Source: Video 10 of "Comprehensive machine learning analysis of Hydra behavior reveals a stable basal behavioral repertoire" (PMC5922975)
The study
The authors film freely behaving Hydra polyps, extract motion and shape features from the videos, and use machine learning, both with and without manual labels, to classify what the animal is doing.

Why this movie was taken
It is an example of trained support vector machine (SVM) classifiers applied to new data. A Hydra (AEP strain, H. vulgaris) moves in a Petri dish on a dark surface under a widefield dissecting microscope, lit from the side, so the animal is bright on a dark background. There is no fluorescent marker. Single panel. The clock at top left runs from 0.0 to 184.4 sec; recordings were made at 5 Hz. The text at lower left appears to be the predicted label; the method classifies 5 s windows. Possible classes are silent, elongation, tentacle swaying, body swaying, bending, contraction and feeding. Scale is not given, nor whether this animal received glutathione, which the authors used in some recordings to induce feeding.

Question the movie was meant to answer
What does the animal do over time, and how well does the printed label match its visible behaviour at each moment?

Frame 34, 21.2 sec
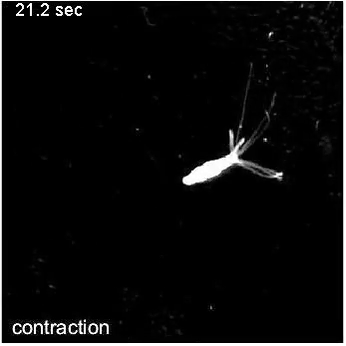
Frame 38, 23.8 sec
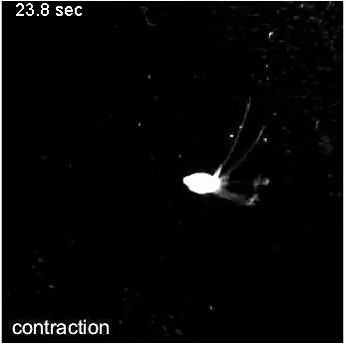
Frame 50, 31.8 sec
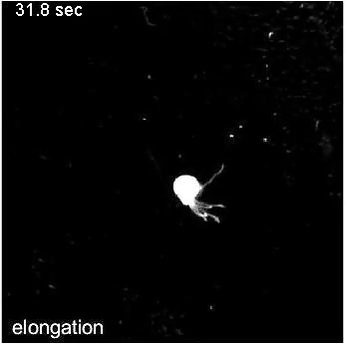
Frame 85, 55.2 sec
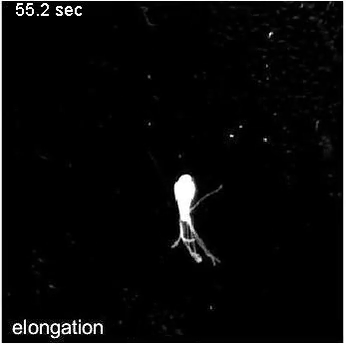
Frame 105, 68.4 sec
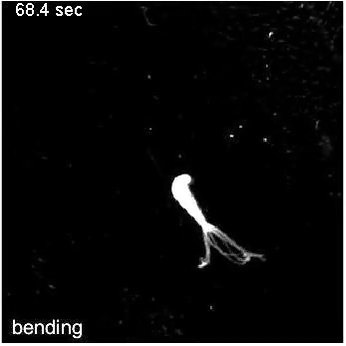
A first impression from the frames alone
A free particle jumps at each of the three large contractions, so it may act as a natural flow tracer. Seen on the contact sheets: one small particle in the water drifts slowly between contractions but shifts abruptly during frames 32-38, 135-143 and 212-214, while other specks stay fixed. The shifts look like a small fraction of a column length, and their directions differ. Inference: the shortening, swinging column moves water well beyond its surface, even behind the foot. Other work has proposed that Hydra contractions renew the fluid layer around the body, which would matter for gas exchange and surface microbes. The background and notes do not mention flow. Identity between frames is assumed for a single faint speck.

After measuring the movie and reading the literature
A drifting speck jumps when the Hydra contracts
In one movie, a loose speck in the water about half a body length from a Hydra's foot jumps in all three strong contractions, most likely because the contracting animal pushes the water around it.

The tests that would settle this, beads at full frame rate with known scale and water depth, cannot be run on this file. What can be checked is whether the speck jumps, and which simple account of the jumps fits best.

The jump is real. One loose speck, 47-71 px from the column beyond the foot, can be followed through all 279 frames. It jumps in 3 of 3 large contractions. Its mean speed rises from about 0.3-0.5 to about 1.8-2.1 px per frame, and it is shifted by 0.27, 0.16-0.20 and 0.12 of the foot-head length while fixed specks stay put. Its steps follow the body's steps (r = 0.83, against at most 0.21 after time shifts). This is one speck and one animal.

The likely cause is water moved by the animal (about 80%). A source-and-sink picture drawn from the body outline matches the speck's steps (cosine 0.72) better than a lever about the foot (0.51) or radial pushing (0.34), and being dragged with the body has the wrong sign. A second, fainter speck on the other side moved at the only contraction where it can be read.

Several results speak against a simple story. The lever, as a mucus thread would give, fits contraction 3 better and the first step of contraction 2 slightly better, but fails on the second step. The flow picture is weak outside the jumps (0.35). Its fitted strength is about 160 times that of body volume alone, and it underpredicts the second speck, which also wanders at times without contraction. A partial shortening at f68-77 moved the main speck only about 1.3 px. Between contractions the speck creeps toward the foot in 4 of 4 re-extensions, faster when the column lengthens, but some inward drift occurs without lengthening. So the partial return is only partly tied to the body.

Among 5 other movies, one repeats it in part: in Video 5 one speck moves outward during shortening, on top of a drift that began earlier. Video 1 shows smooth shared drift; the Video 4 speck also moves and is not a clean negative; Videos 7 and 11 were not usable or not tested.

The searched text and Figures 1, 2, 2 supplement 1 and 3 of the source paper do not mention it. The nearest work opened, PMC10396340, already shows with dye and beads that Hydra contractions renew the fluid layer, chiefly at the head. What remains is an incidental case behind the foot. It says nothing about gas exchange or microbes.

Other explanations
Tether (mucus thread to the foot, swung as a lever): about 12%. For: same turning sense as the column (angular correlation 0.68); fits contraction 3 and the first step of contraction 2 at least as well as flow. Against: fails the second step of contraction 2 (cosine 0.05); distance to foot varies 50-75 px; no thread seen to reach it, and the visible filament is fixed to the dish; the second speck would need another cause. A slack, invisible, stretchy thread is not excluded.
Surface film or general dish drift as sole cause: about 5%. For: specks in Video 1 drift together; slow inward creep exists without lengthening. Against: the jumps are abrupt and timed to contraction, and two specks moved in different directions.
Startled swimming microorganism: about 2%. Against: vector match and timing.
Camera jolt or mistaken identity: under 1%, from fixed specks and the gap-free track.

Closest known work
PMC10396340 (eLife 2023; opened; passages, not its figures). Same: AEP Hydra, water moved by spontaneous contraction, measured with dye and beads/PIV; slow re-extension; Re about 1 at peak. Differs: centred on the head; it reports that at peak contraction fluid further out is unaffected (layer 1.5 mm thick) and flow near the foot is slow (up to about 0.1 mm/s). What is left as new: an incidental shift of 0.12-0.27 foot-head lengths about half a length from the foot on the far side, in one animal. Without scale and in another container this does not contradict it.
PMC5698334 (abstract only): microbes modulate contraction; no flow.
PMC9589958 (abstract only): adhesive footprints; bears only on the tether rival.

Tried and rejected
Camera shift: rejected by fixed specks. Visible filament as tether: it stays fixed. Dragging along with the body: wrong sign (cosine -0.39). Pure volume displacement in unbounded water: about 160 times too weak. Re-extension as the only cause of the inward creep: weakened by inward drift in windows without lengthening. Patch correlation in Video 7: dominated by fixed debris and the passing animal. Second speck after f137: obscured, later track not used. Video 11 specks follow long smooth tracks; not tested against contraction.

